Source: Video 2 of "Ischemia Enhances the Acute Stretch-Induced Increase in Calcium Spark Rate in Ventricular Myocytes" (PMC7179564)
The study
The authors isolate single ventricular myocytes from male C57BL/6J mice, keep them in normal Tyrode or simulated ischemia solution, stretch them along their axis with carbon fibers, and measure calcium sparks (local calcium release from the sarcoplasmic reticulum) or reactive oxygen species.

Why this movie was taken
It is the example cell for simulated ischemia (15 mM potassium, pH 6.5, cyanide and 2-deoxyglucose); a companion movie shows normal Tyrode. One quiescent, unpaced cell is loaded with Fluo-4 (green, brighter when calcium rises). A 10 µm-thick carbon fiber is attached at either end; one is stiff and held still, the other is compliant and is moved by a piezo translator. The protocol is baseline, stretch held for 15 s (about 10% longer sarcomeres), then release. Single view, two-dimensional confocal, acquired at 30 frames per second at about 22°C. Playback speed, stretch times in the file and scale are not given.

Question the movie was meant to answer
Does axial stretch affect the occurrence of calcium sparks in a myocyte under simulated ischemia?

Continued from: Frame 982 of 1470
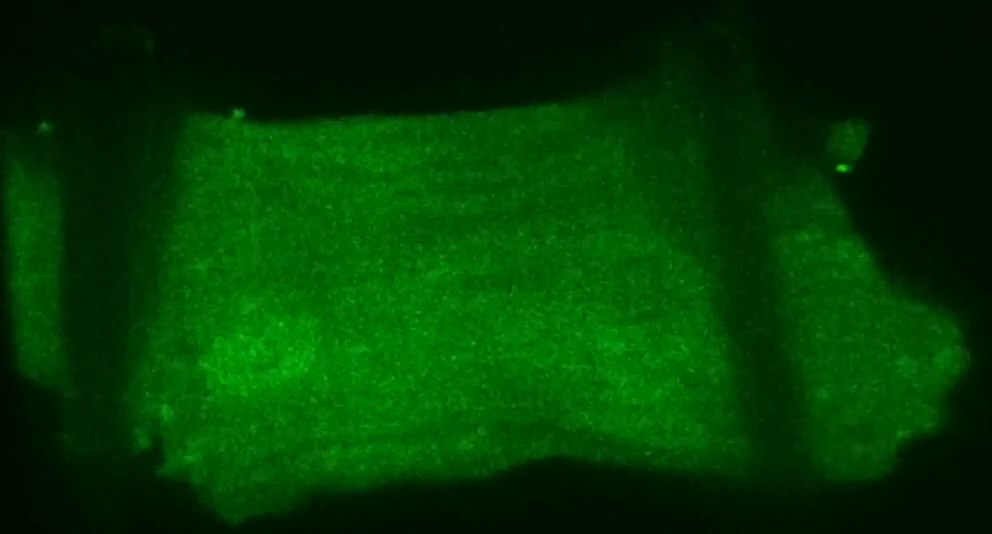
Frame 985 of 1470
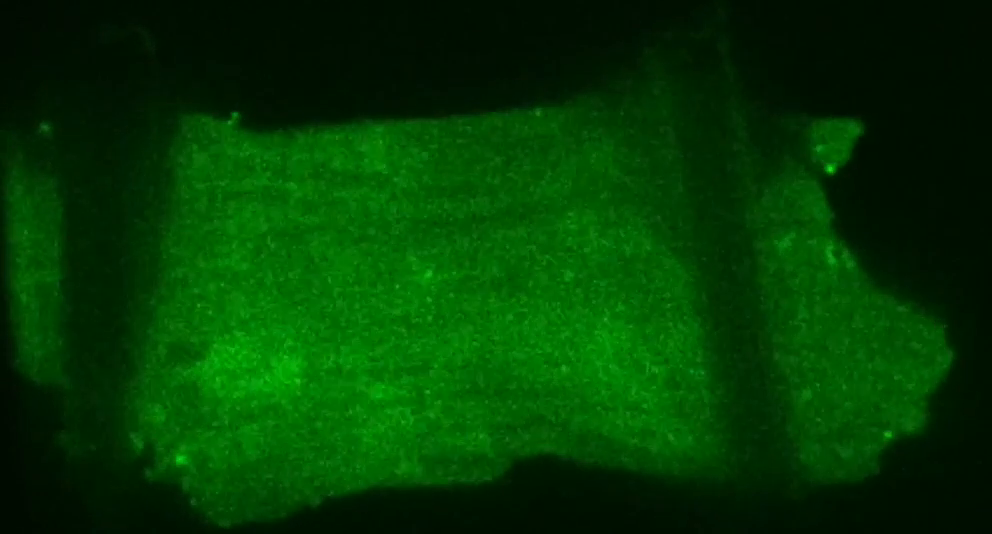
The myocyte is nearing the end of its recoil, and its sarcomeres now give back only a little more length. The driven fiber moves in by roughly 3% of the segment, less than in the two previous steps, while the cell beside the stiff fiber is already back at its resting position, so the load on that fiber has largely gone. The bead by the free end, smeared before, is round again, which also fits slowing. As tension drops, titin probably has less elastic energy left to drive shortening.

The soft Fluo-4 glow at the free-end tip has faded, consistent with a release ending, although focus could explain it too. Small bright points now show along the free end's oblique edge, near the ragged margin and mid-cell. The margins are crisper and the presumed nucleus has lost its ring-like look, so refocusing may account for these points; the mid-cell one may be the fixed interior point returning. No wave or cell-wide calcium rise follows, so nothing here shows that unloading triggers release.

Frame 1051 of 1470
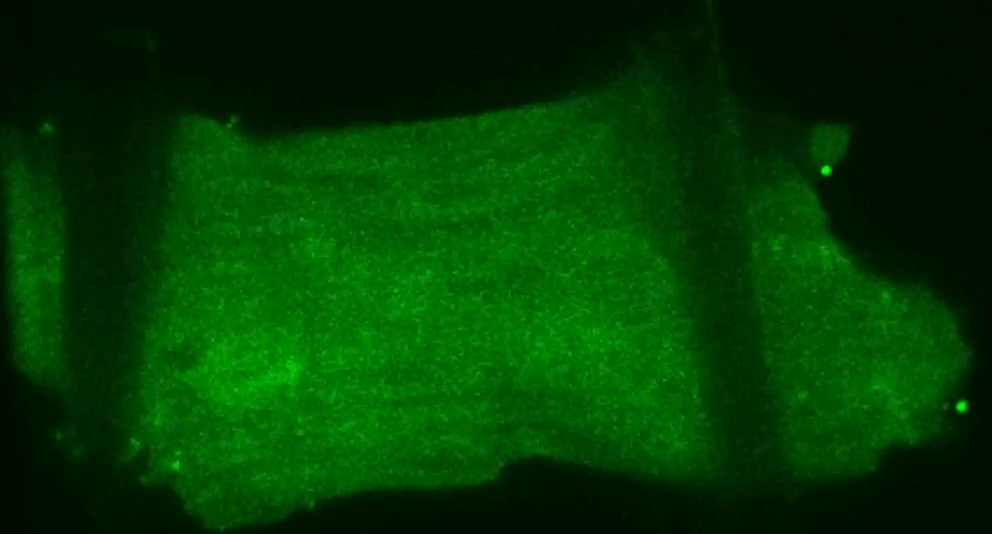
The myocyte has settled back close to its unloaded length, and isolated ryanodine receptor clusters still open. After the recoil, the driven fiber creeps in by only about another 2% of the segment, which probably reflects slow viscoelastic relaxation.

A compact Fluo-4 spot appears beside the driven fiber, inside the segment, and is gone a fraction of a second later, when another shows near the lateral margin opposite the presumed nucleus. That one also vanishes by the next view. The cell is nearly still, so recoil explains these sparks poorly. The current view has only a weak interior glow. Counted from the moment the cell is still, sparks continue at about the resting rate, so unloading neither silences the clusters nor sets off a burst, and no wave or sustained rise follows.

The free-end tip edges outward while its fiber moves inward, and a bead beside it brightens as the fixed interior point fades. The cell is probably still tilting or drifting through the focal plane, so small intensity differences say little about calcium.

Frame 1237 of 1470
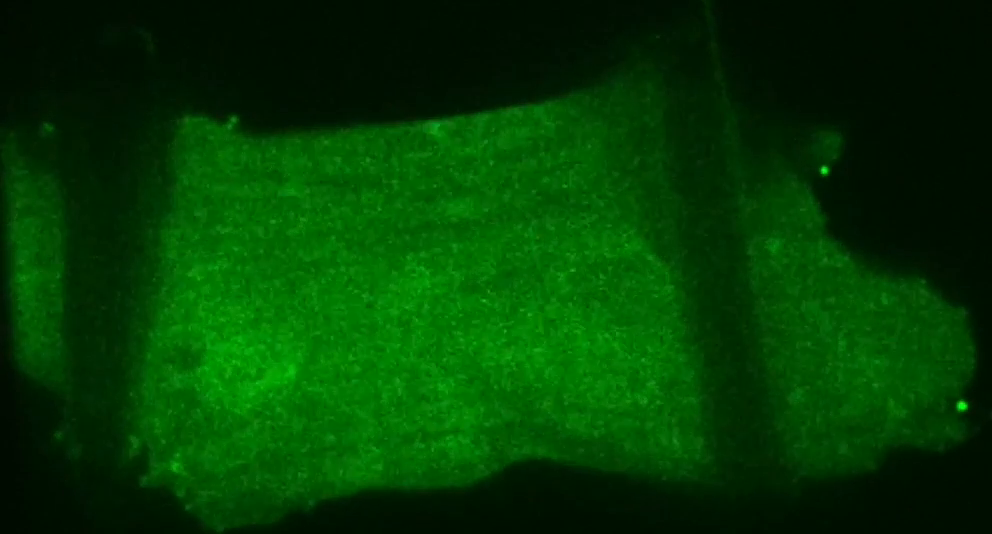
The myocyte is resting close to its unloaded length, and its ryanodine receptor clusters keep firing at about the pre-stretch rate or slightly below it, with no sign of a rebound burst several seconds after unloading. The fibers hold almost the same spacing, so viscoelastic creep has nearly ended and motion explains new Fluo-4 spots poorly.

Several of these sparks arise in the band near the margin opposite the presumed nucleus. One compact spot is gone a second later, when others appear closer to the driven fiber and near the opposite margin. A faint glow then comes up in the first region, a brighter patch follows slightly farther along, and in the current view a small spot sits at the cell edge itself. That edge site had also fired once about five seconds earlier and stayed dark in between, so one release site can recover and reopen. The other sites are separate and change over seconds, far slower than a calcium wave travels in other work, so neighbouring clusters probably open independently.

The flap beside the free end dims, so focus is still drifting. Background Fluo-4 shows no clear sustained rise and the cell no rigor shortening, so calcium removal still appears to match release.

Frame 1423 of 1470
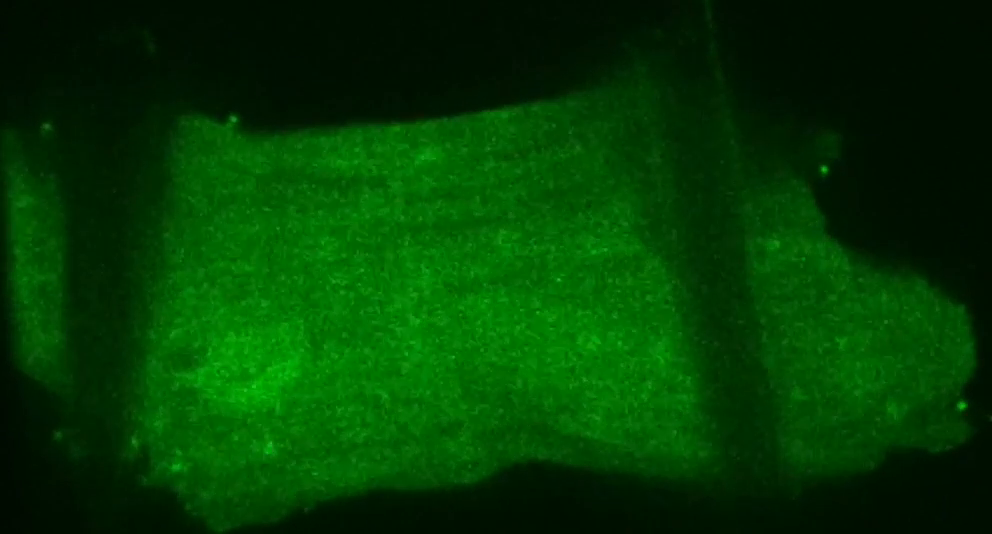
The myocyte stays near its unloaded length, and scattered ryanodine receptor clusters keep opening without a rebound burst or wave. The fibers hold their spacing, so slow relaxation is essentially finished. A candidate spark appears near the ragged margin, then two soft glows mid-cell, one or both probably decaying or out-of-focus releases. About a second later, two brighter spots show near the opposite margin on the stiff-fiber side and one beside the driven fiber. All have faded by the next view, and the current spots are weak and elsewhere.

The edge spot I listed last time goes dark within about a tenth of a second, flashes again one second after its first appearance and once more nearly four seconds after that. It is therefore repeated release from one site, not a fixed feature or a long-lasting spark. In other work, sparks also recur at preferred sites where receptor clusters lie close together (PMC10205181).

Release late in the recording means the SR still holds calcium, probably because its pump still has some ATP. Neither rigor shortening nor a sustained Fluo-4 rise has appeared. The rate is slightly below the unstretched baseline; dimming beads show that focus still drifts, which could hide the weaker sparks.

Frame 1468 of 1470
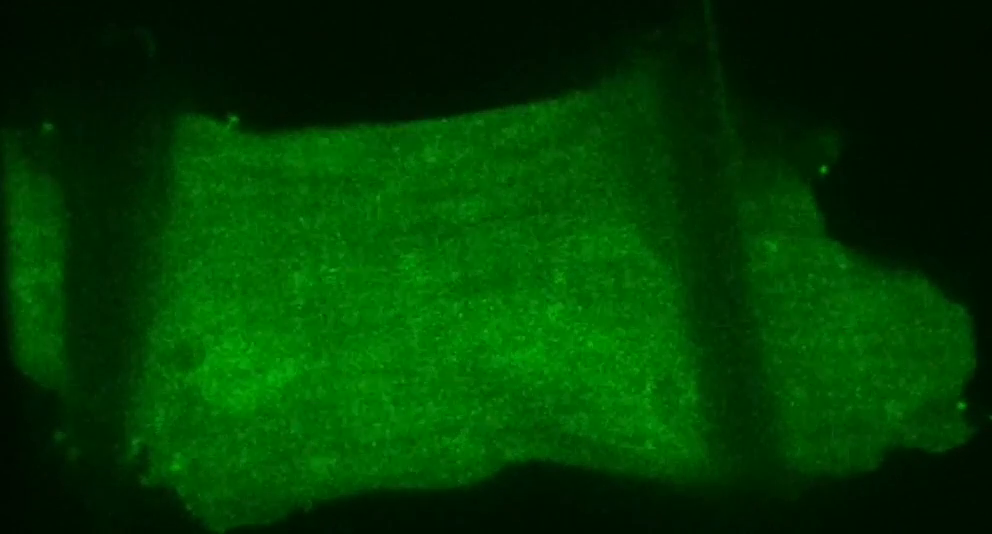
The myocyte ends the recording near its unloaded length, with ryanodine receptor clusters still opening locally. A small Fluo-4 spot near the margin opposite the presumed nucleus has gone by the next view, and a faint one follows mid-cell. Two more then show together, one near that same margin and one beside the driven fiber, and both fade. The current view has only weak mid-cell brightenings, some close to noise.

The fibers hold their spacing, so neither creep nor rigor is shortening the cell, and the absence of a wave or sustained Fluo-4 rise argues against calcium overload. The presumed nucleus blurs while a small dark, dye-poor spot beside it sharpens, probably through focus drift.

Across the movie, stretch triggered no wave, and the notch it opened beside the stiff fiber closed again on release. Sparks ran at about 27 a second before the stretch, 27 during the hold and 25 afterwards, so this cell gives no clear rise on stretching and no transient. A change of about a tenth could be hidden by chance and focus drift. Replicate cells and unstretched controls are needed to detect an effect that small.

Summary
Ryanodine receptor clusters on the sarcoplasmic reticulum open by chance, and each opening raises Fluo-4 briefly and locally. If frames match the 30 per second acquisition, the movie lasts about 49 s. For the first 17 s (frames 1–514) the resting myocyte fired about 27 sparks a second between the fibers, counted ten times a second; the average spark was about a third above background and nearly gone a tenth of a second later. From about frame 517 the driven fiber pulled outward, lengthening the cell until roughly frame 535 (18 s). Fiber separation was then 20% above rest and crept to 24% during the hold, while landmarks inside the cell separated by about 11–16%. Sparks continued at about 27 a second through the hold, with no burst at its start and no decline late in it. Release began near frame 976 (32.5 s), and the cell recoiled within about half a second, probably through titin, then crept back to within about 1% of its starting length. Sparks continued at about 25 a second to the end. The cell showed no calcium wave, sustained calcium rise or rigor shortening, so calcium removal probably kept pace with release.

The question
In this cell the answer is no clear effect. Counts in the same part of the cell were 26.9 ± 1.3 sparks a second before stretch, 27.1 ± 1.4 during it and 24.9 ± 1.3 after it. The first 3 s of the hold gave as many events as any 3 s of baseline, and detection was about equally sensitive in each phase. A model of X-ROS signaling gives a rise of about 1.7-fold to twofold on stretch (PMC8152234); a change that large would have been obvious here. A change of about 10% could be missed, because of chance, the shift in focal plane during stretch, and sampling that skips some sparks. The few frames of fast movement could not be counted reliably. It is one cell, and the movie carries no oxidant signal, so it neither rules out an average effect across cells nor shows a mechanism. Many cells and unstretched controls are needed.

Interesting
1. The cell strained unevenly. Interior landmarks separated by about 11–16% while the fibers separated by 20–24%, and a notch that opened beside the stiff fiber during the stretch closed on release. Cytoplasm near the attachments may shear or peel reversibly. I am fairly sure of the mismatch, less sure of its cause. Local sarcomere length maps would test it.

2. Sparks recur at preferred sites. Pairs of sparks at the same spot were about 1.7 to 1.9 times as common as expected by chance in every phase, and one site at the cell edge flashed at frames 1075, 1237, 1267 and 1381, dark in between. These sites may be dense or sensitized receptor groups, like the recurring spark sites in rat myocytes (PMC10205181). Confidence is high for recurrence, low for its cause. Receptor imaging in the same cell would test it.

3. The companion cell in normal Tyrode fired only about 2 detectable sparks a second by the same method, against 27 here, yet sparks here never grew into a wave and the cell did not shorten in rigor. Simulated ischemia may raise spontaneous release while acidosis limits spread; local acidosis inhibits sparks in other work (PMC5852542). This compares one cell with one cell, with different compression and scale, so confidence is low. Many cells, caffeine tests of store content and varying pH alone would help.

